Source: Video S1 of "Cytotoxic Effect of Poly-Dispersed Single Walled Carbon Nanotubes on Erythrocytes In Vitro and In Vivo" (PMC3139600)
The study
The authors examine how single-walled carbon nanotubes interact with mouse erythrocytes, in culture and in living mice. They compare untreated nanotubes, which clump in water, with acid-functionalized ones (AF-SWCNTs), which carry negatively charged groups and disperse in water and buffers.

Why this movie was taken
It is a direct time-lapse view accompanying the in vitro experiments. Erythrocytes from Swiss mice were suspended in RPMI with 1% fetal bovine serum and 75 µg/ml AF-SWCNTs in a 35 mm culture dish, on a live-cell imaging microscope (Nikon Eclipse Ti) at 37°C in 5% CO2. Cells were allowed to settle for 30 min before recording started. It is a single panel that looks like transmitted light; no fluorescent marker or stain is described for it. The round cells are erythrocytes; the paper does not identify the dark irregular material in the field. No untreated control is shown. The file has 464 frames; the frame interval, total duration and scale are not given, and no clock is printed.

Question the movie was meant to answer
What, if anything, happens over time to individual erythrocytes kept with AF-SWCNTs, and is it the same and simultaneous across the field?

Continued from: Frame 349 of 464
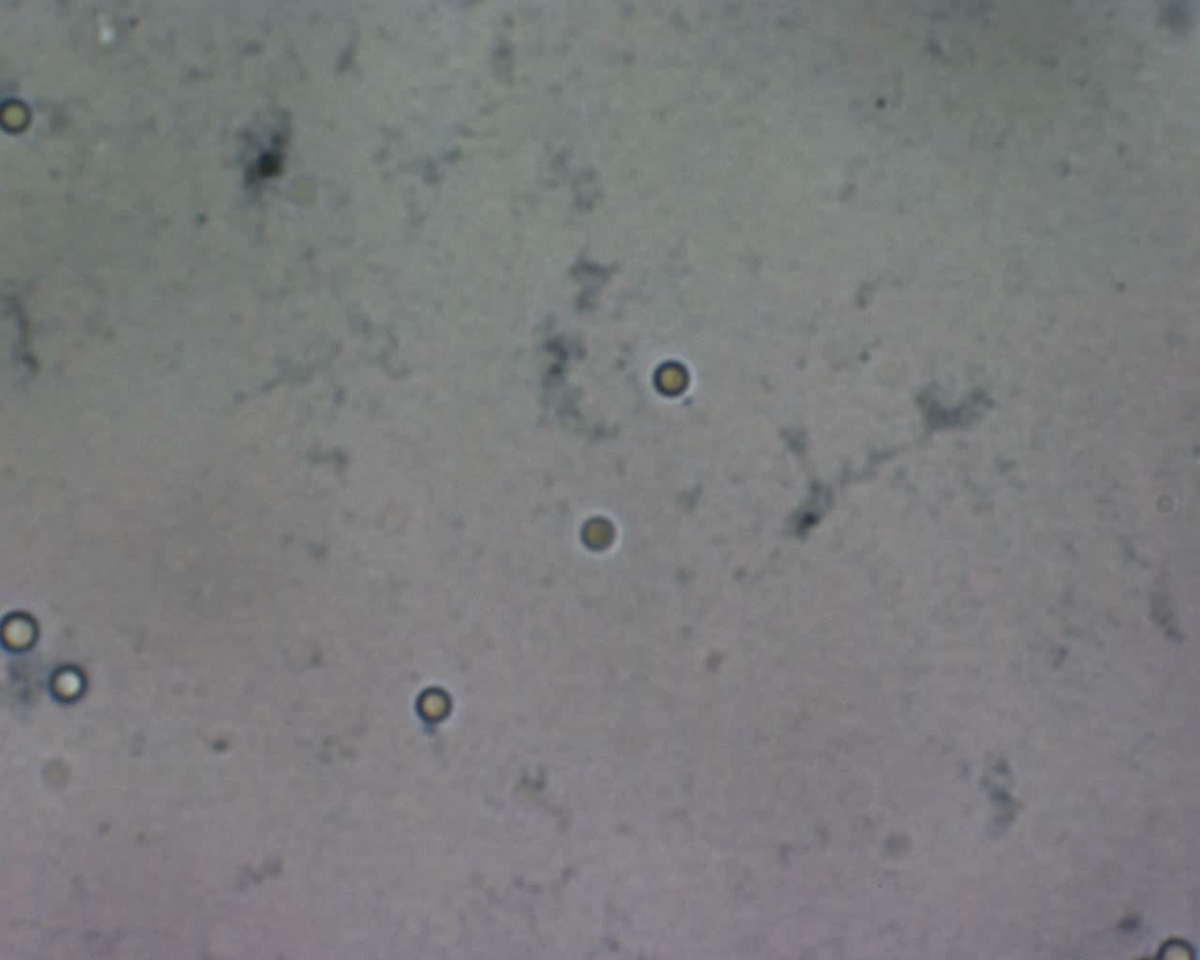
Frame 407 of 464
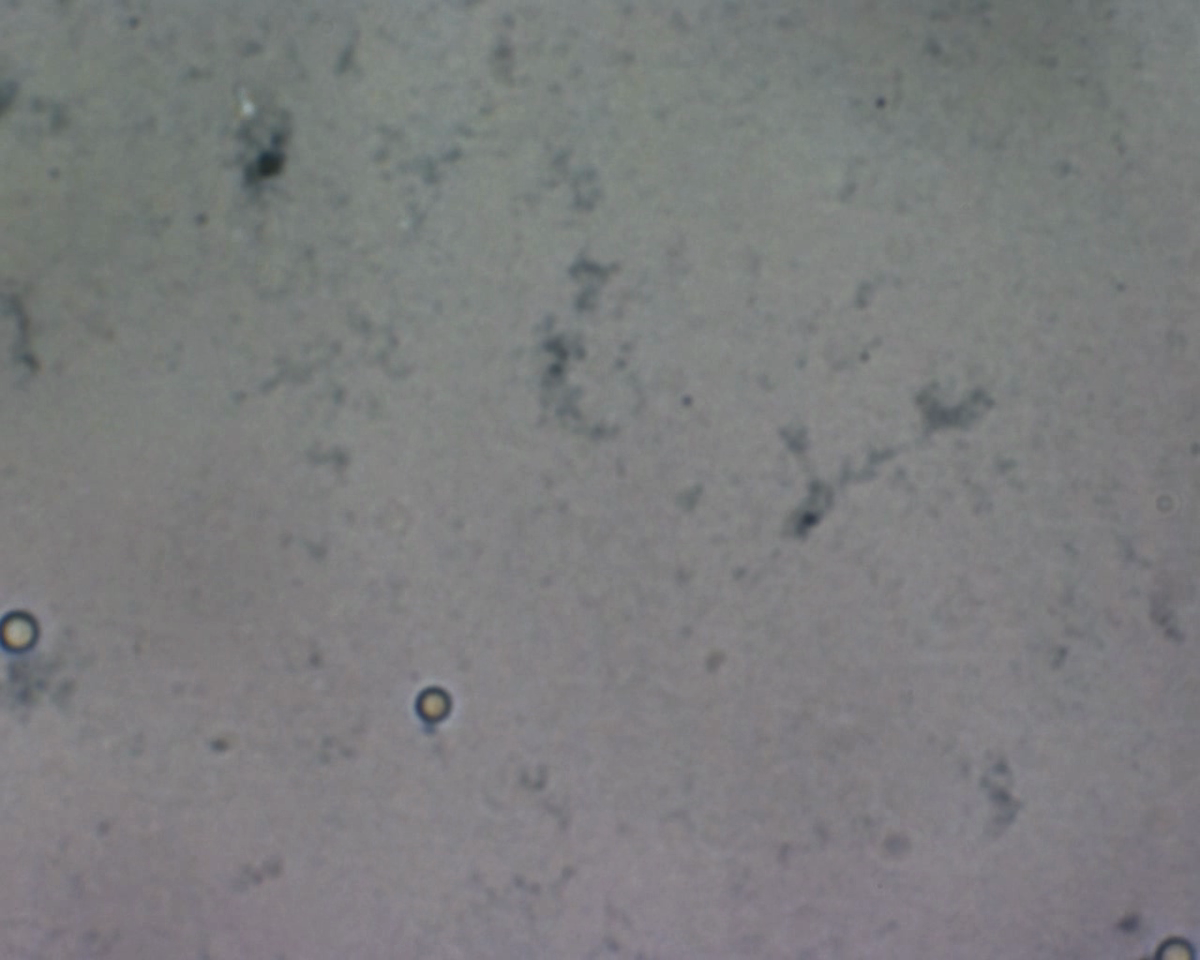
Haemolysis has left only three dense erythrocytes in view. The central cell, caught tinted and rimless last time, is almost invisible within about ten frames, which confirms that this state is the first moment of haemoglobin loss, not a lasting condition. The dense cell above it and one of the two cells at the left edge then collapse within about a frame or two of each other, although far apart. The top-left cell goes some 20 frames later, again as a brief pale disc where it sat, and no dense cell is lost after that. With so few left, this pause means little.

The left-edge survivor sits beside nanotube-like material that its lost neighbour also touched, and the lower-centre survivor has a dark speck attached, so similar visible contact still gives different lifetimes. Cell age or membrane condition probably contributes.

The new ghosts fade quickly, whereas a pale disc at lower right has kept the same contrast since the start. It does not behave like the ghosts formed here, so it may not be a recently lysed cell at all, although a ghost that resealed around residual haemoglobin before recording is possible.

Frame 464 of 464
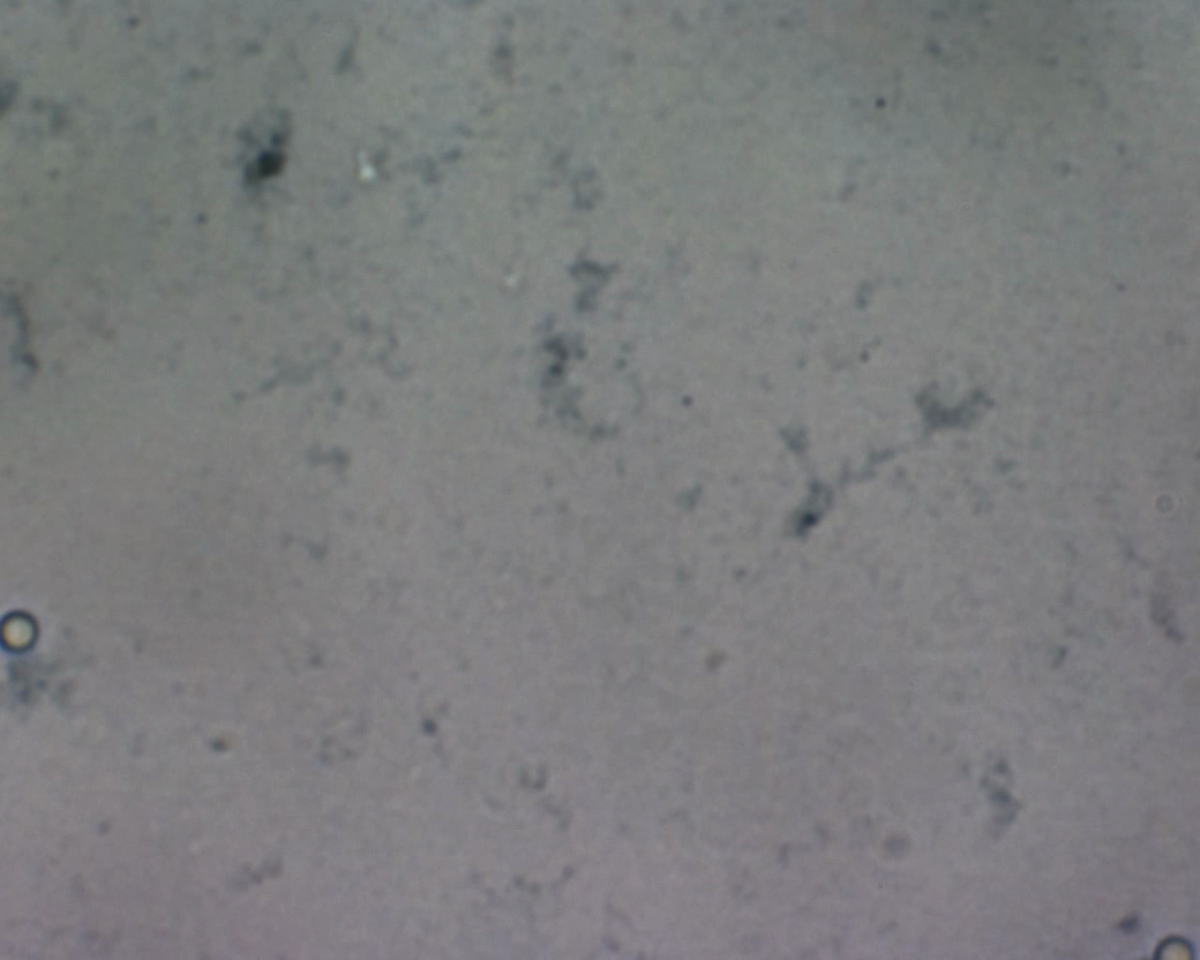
The lower-centre erythrocyte now haemolyses, leaving two dense cells, both at the field edge. It keeps its sharp rim and tinted interior for most of the interval, then within about two frames becomes a faint, tinted, rimless ghost that is almost invisible by the end. This repeats the earlier sequence: intact for a long time, then rapid haemoglobin loss without obvious swelling, as expected when a membrane crosses a failure threshold.

The dark speck it touched stays in place, so the speck was not part of the cell and was probably deposited nanotube material. The left-edge cell beside similar material remains dense, so contact still does not set the timing.

Over the movie, nearly every erythrocyte in view is lost, many with visible ghosts, at widely scattered times. That fits cumulative membrane damage acting on cells of differing fragility. AF-SWCNTs are a plausible cause, and acid-treated multi-walled nanotubes damaged human red cells in other work (PMC3393720). Without an untreated control, spontaneous or imaging-related lysis cannot be excluded, although two cells that lysed soon after drifting into view make light within the field alone less likely.

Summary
Each mouse erythrocyte is a haemoglobin solution held by a membrane it cannot replace, so its survival depends on that barrier staying tight. At frame 1 roughly 65 dense, smooth, round cells are visible. Individual cells then keep their contents for a long time and lose them abruptly. About 44 remain at frame 117, 20 at frame 233, seven at frame 349 (one already rimless) and two at frame 464. Many leave a faint disc of about the parent cell's size, best explained as a haemoglobin-depleted ghost. Refractile rim and haemoglobin tint fall together, halving within about two or three frames, and the disc typically drops below a tenth of its contrast in about ten more. Touching neighbours often fail at very different times, so damage does not obviously spread by contact. Two cells drifting through also lyse in transit. The lower-right cluster slides out of view with its clump, so counts of lysis are approximate.

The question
The movie clearly shows what happens to erythrocytes kept with AF-SWCNTs: most lose their haemoglobin or vanish, many with visible ghosts. The outcome is shared by nearly the whole field but is not simultaneous. Losses begin in the first frames and continue to about frame 451; frames 117, 233 and 349 show intact cells beside places already emptied. Two edge cells are still dense at frame 464. The movie only partly answers whether nanotubes are responsible. It has no untreated control, dispersed nanotubes cannot be resolved, and exposure began at least 30 min before recording. Spontaneous or light-induced lysis remains possible, although the drifting cells lysed soon after entering view, which weakens light within the field as the sole cause. Visible clump contact did not predict timing.

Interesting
1. Among 57 cells that could be followed individually outside the moving cluster, the fraction of remaining cells lost rises from about a third by frame 117 to over half, then two-thirds, then five of the last six. This could mean accumulating damage, or released haem or light adding stress; hemin can make human red cells round up and lyse (PMC10969559). Yet nearest neighbours fail no closer in time than chance, and about 15 touching or overlapping pairs are typically some 144 frames apart, which argues against strong local spread. Confidence is moderate because late numbers are small. Survival curves from many fields, with untreated, dark and haem-scavenger conditions, would separate these.

2. No separate leaky phase precedes collapse: tinted, rimless discs are the first frames of one rapid loss. Isolated cells do show a slight increase in apparent radius beforehand, about 1% (a fraction of a pixel), larger than in cells that lysed later measured at the same moments. For already spherical cells that would be about 2% more area, near the roughly 3% a red-cell membrane tolerates (PMC10097772), so it fits slow osmotic swelling to a threshold. Confidence in the single-step loss is high, in the swelling low to moderate, since a small optical change could mimic it. Quantitative phase imaging at higher magnification, with osmotic protectants, would test it.

3. Dark material appears where several cells sat, and the lower-right clump travels with the cells touching it. Nanotubes may have lain hidden beneath cells or been bound to their membranes. Confidence is moderate that material was hidden and that the moving clump adheres to cells, low that it is nanotube bound to the membrane. Confocal Raman mapping before and after lysis could distinguish these.

